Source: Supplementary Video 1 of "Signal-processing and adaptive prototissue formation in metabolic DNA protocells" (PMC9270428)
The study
The authors build cell-like compartments (protocells) entirely from DNA, with a DNA interior (core) and a DNA shell. They load the core with a DNAzyme, a catalytic DNA that cuts an RNA linkage in added DNA substrates, and test how such signals are processed. There are no living cells.

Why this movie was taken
It is a fluorescence recovery after photobleaching (FRAP) experiment, done after the DNAzyme-loaded protocells had finished cutting a self-reporting substrate (Subs-1). Green is Atto488, a strand hybridised to the shell. Red (called magenta in the paper) is Cy5 on the cut product, unquenched by cleavage. Confocal microscopy, both channels merged. Labels give the bleach cycle, from "post bleach cycle-1" to "post bleach cycle-7". The pink box lies over the core and the green box over part of the shell; they appear to mark the bleached areas. Methods: 6 s per bleach step, post-bleach images every 10 s. The printed clock runs from 00:00:00:00 to 00:01:16:18, but its units are not stated and it may be playback time. The bar is unlabelled (3 or 5 µm in related figures).

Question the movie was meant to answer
How does fluorescence in the shell and in the core behave after each of several successive bleaches?

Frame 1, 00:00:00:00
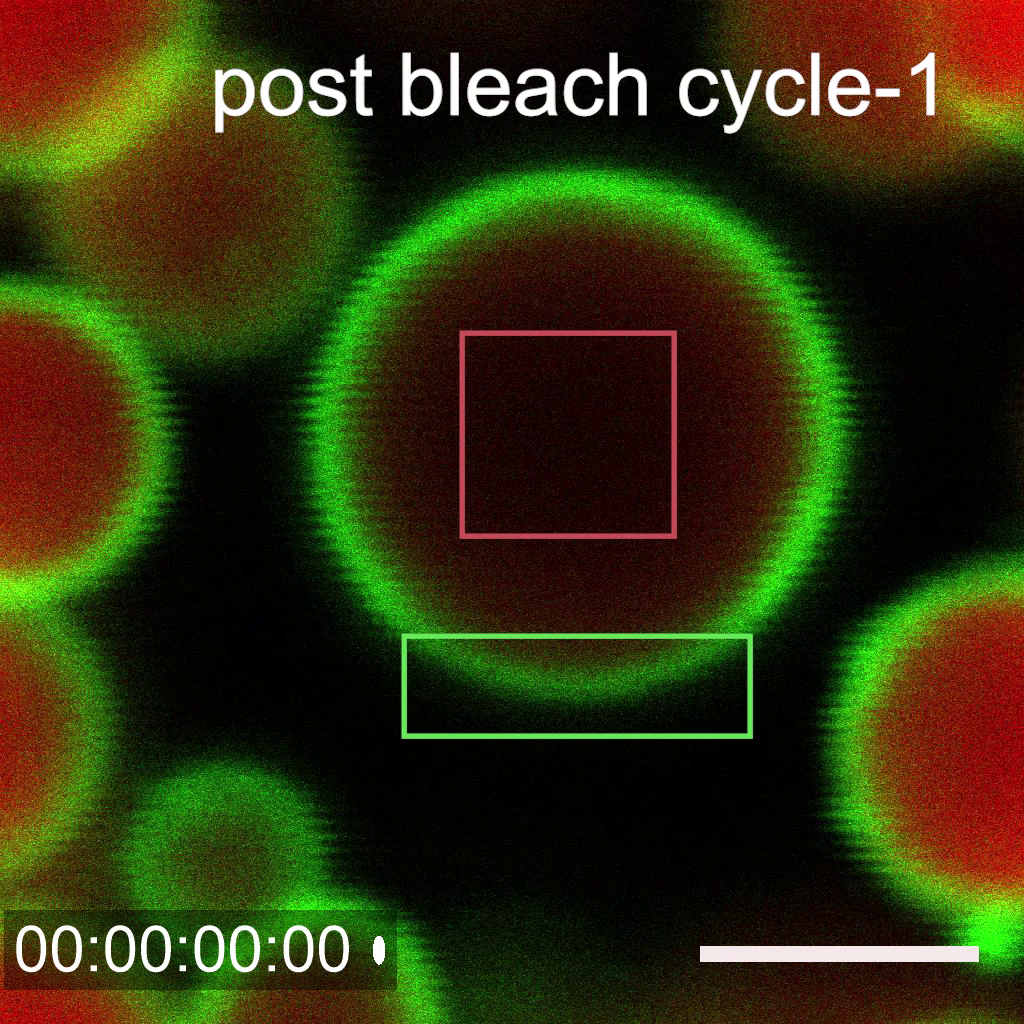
Each sphere is a protocell made only of DNA: a shell carrying hybridised Atto488 strands encloses a core loaded with DNAzyme. The DNAzyme has already cut Subs-1 at its RNA linkage, separating Cy5 from its quencher, so Cy5 signal now reports accumulated product rather than ongoing catalysis. The bleaches ask whether each part can exchange its molecules. Signal can return if unbleached strands move in, but also if some dyes were only temporarily darkened.

Just after the first bleach, the two compartments already differ. Cy5 is almost gone from the boxed centre of the target core, but it is also low all the way out to the shell, where about twice as much remains. Two causes could deplete the whole core: mobile product passing through the bleached zone during the 6 s step, or bleaching light spreading beyond the box. Neighbouring cores keep far more Cy5, but the nearest are dimmer on the side facing the target, which slightly favours spread light. There is no pre-bleach frame, so less product from the start remains possible too. Atto488, by contrast, is dimmed mainly in the boxed arc, to about half the brightness of the opposite shell, as expected if its strands are held in place by hybridisation. Whether either part recovers can only be judged from later frames.

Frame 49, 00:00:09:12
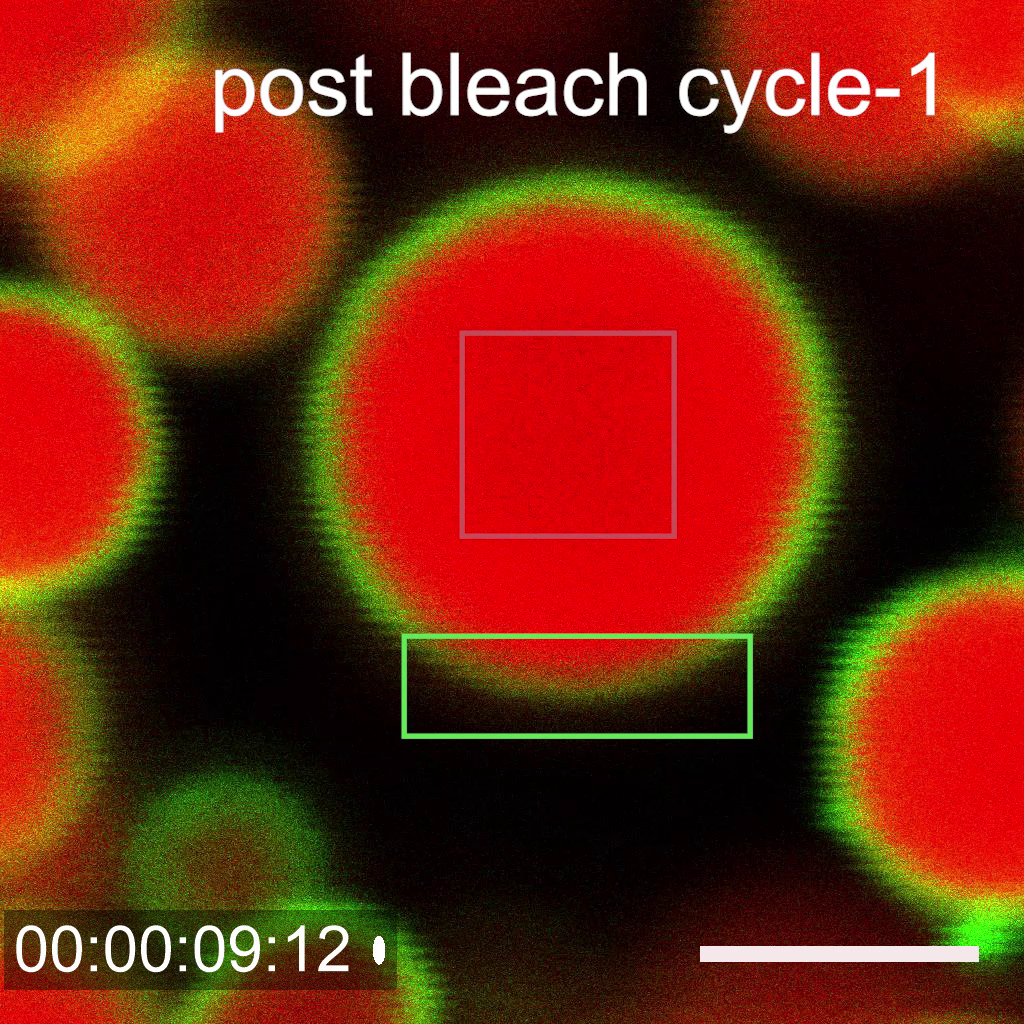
The core regains Cy5 fluorescence while the bleached part of the shell does not regain Atto488. Cy5 returns quickly, with most of the rise early in the interval. The outer core reaches near-saturated display first and the boxed centre follows, but saturation cuts the brighter region's rise short, so this order is not good evidence for product diffusing inward. The core then levels off with only a faint deficit in the box, which saturation could also understate.

Unboxed neighbouring cores brighten over the same period, so they too had been darkened. Diffusion within the target cannot explain that, and the medium between protocells stays almost free of Cy5. Cy5 returning from a reversible dark state, in every core exposed to some of the bleaching light, would explain the shared rise; product exchange through the medium is a weaker possibility.

The boxed shell arc shows no Atto488 recovery, supporting immobile hybridised strands. Atto488 also fades around the rest of the shell, by almost a fifth, and on neighbours. Bleaching during imaging is one cause, and a small change of focal plane may add to the change on neighbours.

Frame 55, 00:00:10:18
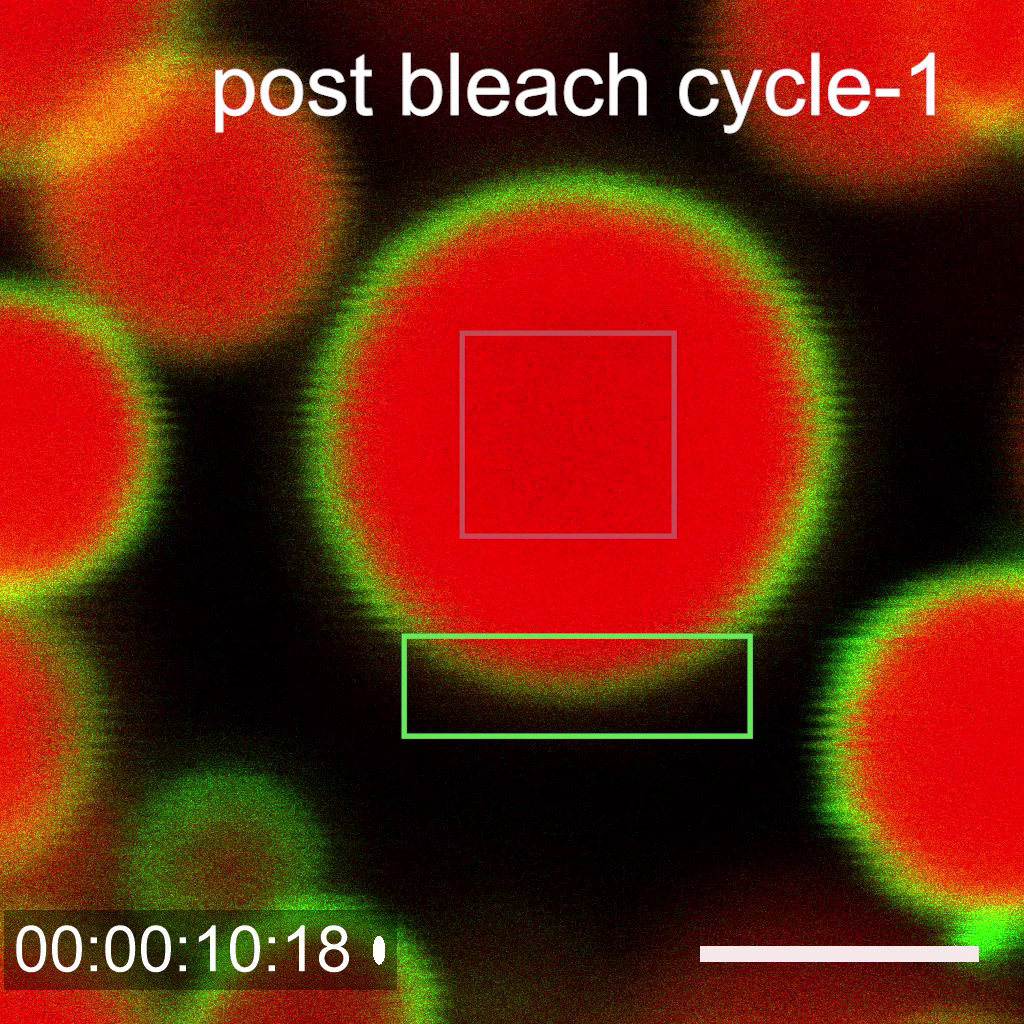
The protocell has settled into a plateau, with no change in either compartment beyond frame-to-frame noise. Cy5 product stays uniformly strong through most of the core, so whatever restored its fluorescence has largely finished. A steady signal cannot show whether the product is moving.

A faint Cy5 deficit persists in and just around the boxed centre and is not closing. If it is real, some product there was permanently bleached and is not being swapped for fluorescent product, perhaps because it is base-paired to DNAzyme or core strands. Near-saturated signal makes the size of this share impossible to judge.

The boxed shell arc remains dim in Atto488 beside its brighter flanks, and its margins do not visibly fill in. This longer wait strengthens the case that shell strands neither slide along the shell nor exchange noticeably on this timescale.

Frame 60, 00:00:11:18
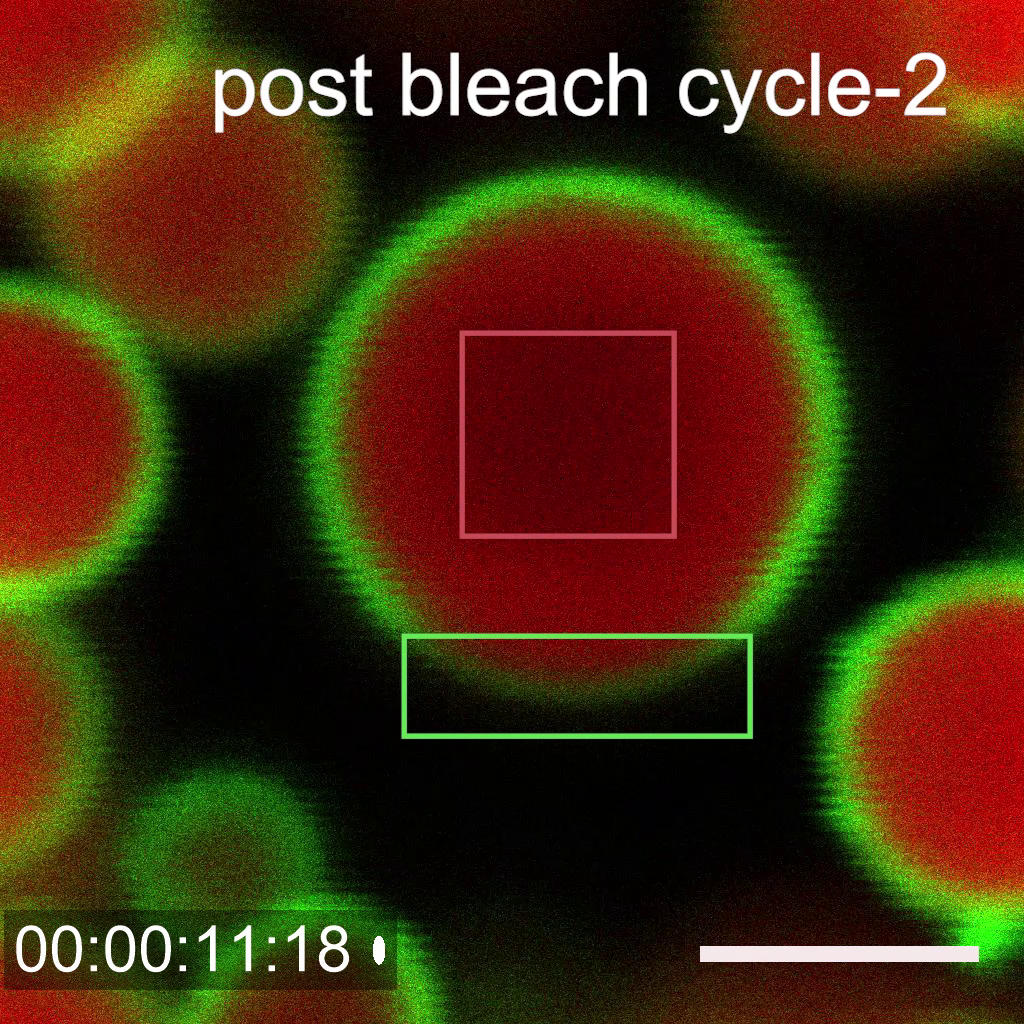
The second bleach empties the core of fluorescent Cy5 product again, and the signal is already returning. Only about a tenth of the Cy5 signal survives in the boxed centre and under a fifth in the outer core. Because this core was bright beforehand, the bleach itself explains the loss, so cycle 1 probably did not begin with a product-poor protocell. The centre remains darker than the rim, but both climb at the same time, with no bright front moving inward. Product diffusing in from the rim should instead make the centre lag.

Unboxed neighbours dim too, less deeply, and brighten in step with the target. Their loss is already present in the first image after the bleach, which is hard to explain by product crossing the almost empty medium. Stray bleaching light driving Cy5 into a reversible dark state fits better.

Atto488 outside the boxed arc is brighter after this bleach than before it, regaining much of its earlier fade, so that fade was not simply permanent bleaching. Nearby Cy5 may partly quench Atto488 by energy transfer, releasing it when Cy5 is bleached, although a display change could look similar. The boxed arc stays dim, still consistent with fixed shell strands.

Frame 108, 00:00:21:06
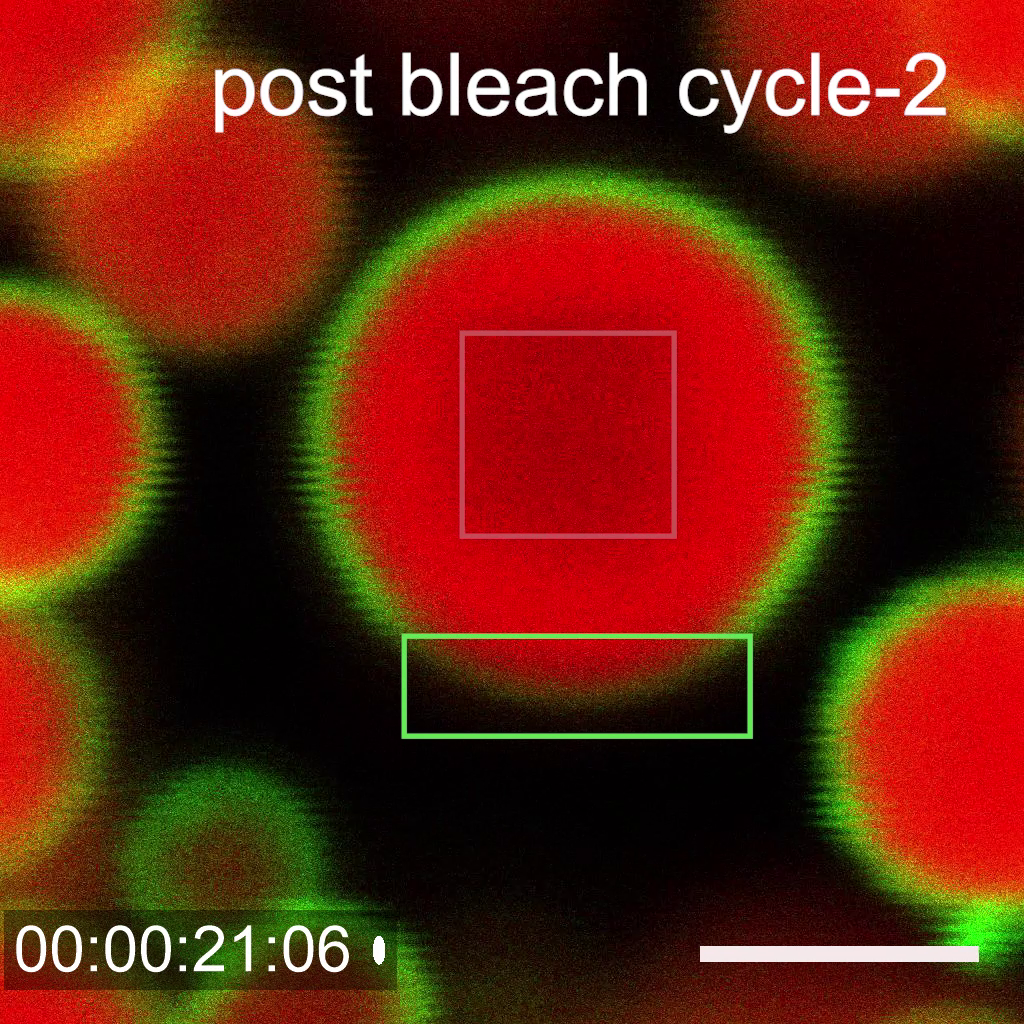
The core regains Cy5 fluorescence, but this time the boxed centre stops short. Signal rises fast early in the interval and then flattens, leaving the outer core near display saturation and the box plainly darker, at about four fifths of the outer signal. Slow inward diffusion should make the centre lag and then keep closing such a gap. Instead centre and outer core are half-recovered at almost the same moment, about 35 s after the bleach if images are 10 s apart. The lasting deficit suggests permanently bleached product that stays in the box, probably base-paired to core DNA, and added to by each bleach.

Neighbouring cores brighten on nearly the same schedule. A timescale shared by boxed centre, outer core and separate protocells points to a property of the dye, such as escape from a reversible dark state, more than to product travelling any distance.

Atto488 in the unboxed shell fades as Cy5 returns, repeating the inverse relation and favouring energy transfer. It ends somewhat dimmer than at the previous plateau, so some permanent bleaching is probably added, and display effects remain possible. The boxed arc still shows no recovery.

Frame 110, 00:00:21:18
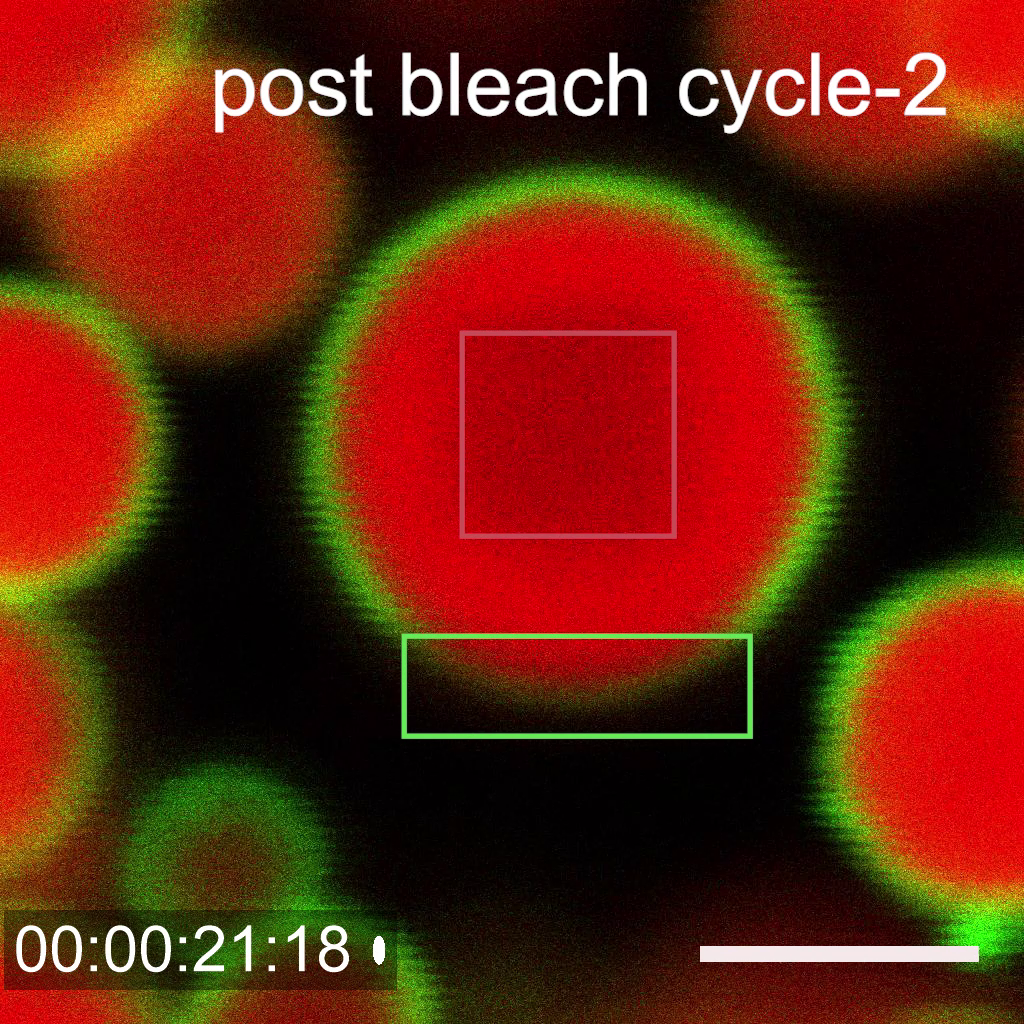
The protocell has reached its second plateau, and neither compartment changes beyond frame-to-frame noise. In the outer core, Cy5 product stays near display saturation while the boxed centre remains clearly darker, with no sign of filling in from its edges. Whatever restored the signal has largely finished, so the remaining deficit fits a permanently bleached fraction held by the core DNA. The interval is short, however, and very slow unbinding and exchange would look the same. The deficit's soft edge reaches slightly past the box, which could reflect either spread of the bleaching light or limited movement of the product.

Atto488 in the boxed shell arc stays dim beside its brighter flanks, again consistent with anchored strands. With Cy5 steady, Atto488 elsewhere in the shell is steady too. That is compatible with energy transfer between them but does not test it; the next bleach would.

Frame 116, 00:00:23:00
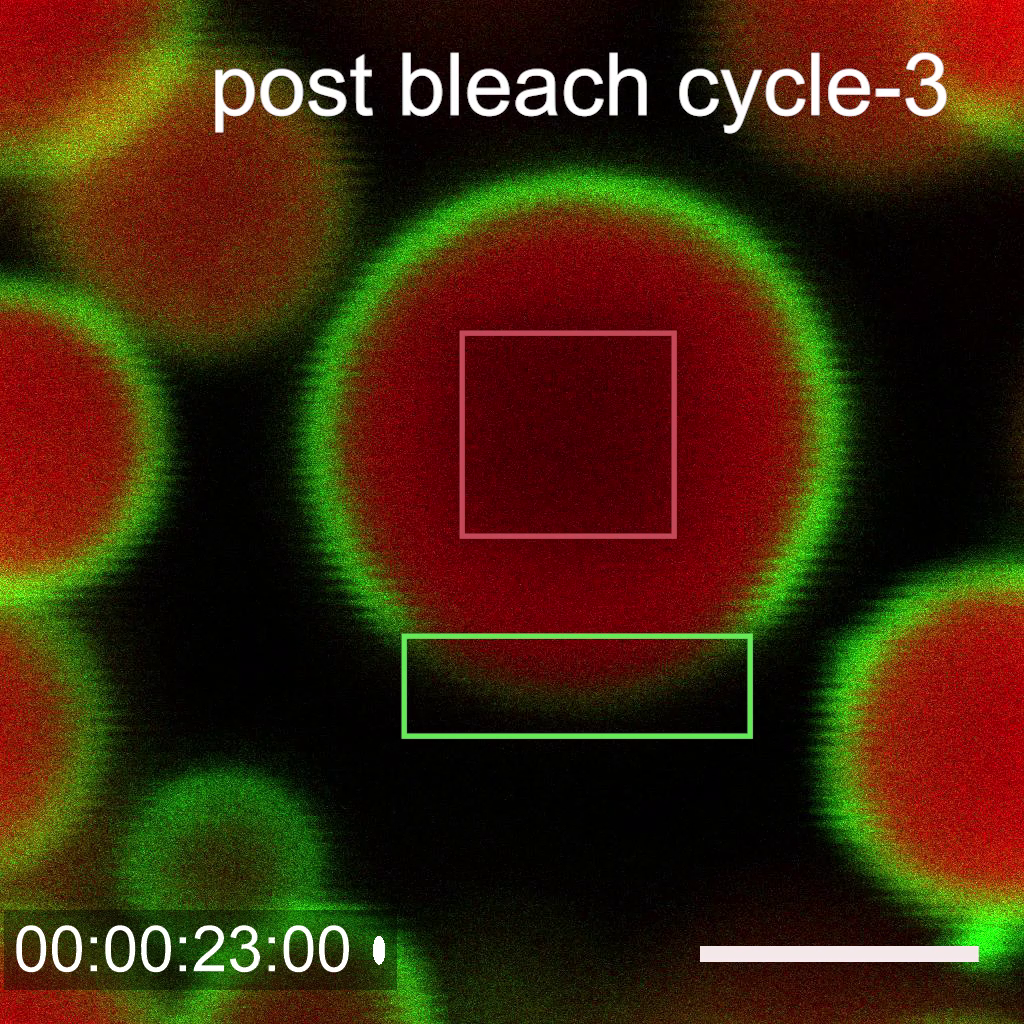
The third bleach again strips most Cy5 fluorescence from the whole core, and the signal is returning steadily but is still well short of its plateau. With the core now below display saturation, its pattern is easier to trust. A broad deficit remains in and around the box, yet the centre has already risen almost fourfold from its post-bleach level and the outer core threefold, and no front closes on the box. The gradient therefore looks like unequal permanent loss, with recovery in place, rather than product still diffusing inward.

Unboxed neighbours again dim together and brighten in step with the target. The medium between them is almost empty of Cy5, so a common refill from outside would need a large, dilute reservoir; a reversible Cy5 dark state is the more likely source.

Atto488 in the unboxed shell and on neighbours brightens abruptly as Cy5 drops, as energy transfer predicted, although a display change remains possible. The boxed arc stays dim, so its bleached strands are still not being replaced.

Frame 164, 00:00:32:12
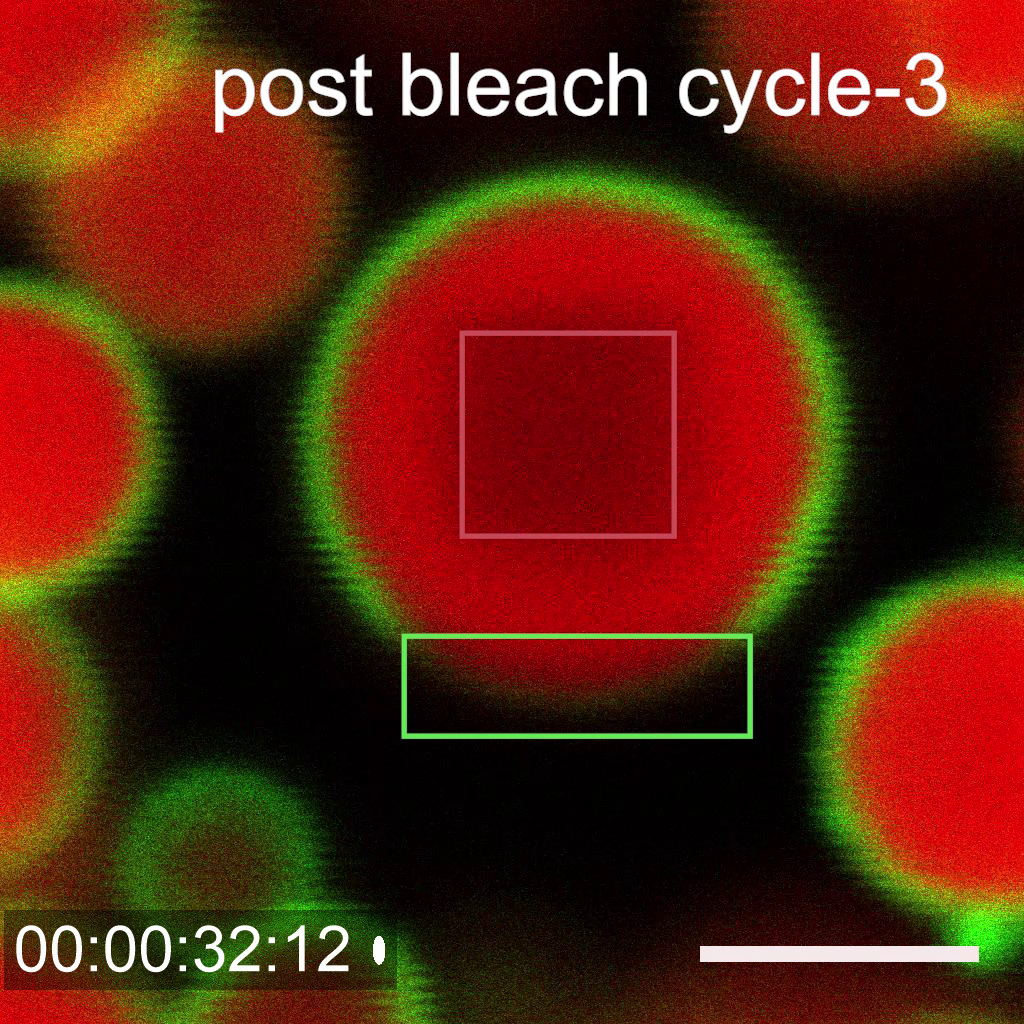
The core regains Cy5 fluorescence quickly, then levels off with its boxed centre darker than at either earlier plateau, at about 70% of the outer core. Centre and outer core brighten together and are half-recovered within the same image or so, but the centre never catches up. Its soft-edged deficit stays put and extends a little past the box, so each bleach is probably adding permanently darkened product that exchanges poorly, perhaps because it is base-paired to core DNA.

Unboxed neighbours recover on nearly the same schedule. Much of the product is therefore probably regaining fluorescence in place from a reversible Cy5 dark state, leaving the irreversible loss greatest in the box. Cy5 is a known reversible photoswitch (PMC9884076), though whether this buffer supports that switching is not stated. A minor mobile share refilling around a retained fraction remains possible.

Atto488 in the unboxed shell and on neighbours fades gradually as Cy5 returns, a third repeat that fits energy transfer, though not display effects excluded. The boxed arc shows no recovery, so its strands remain anchored.

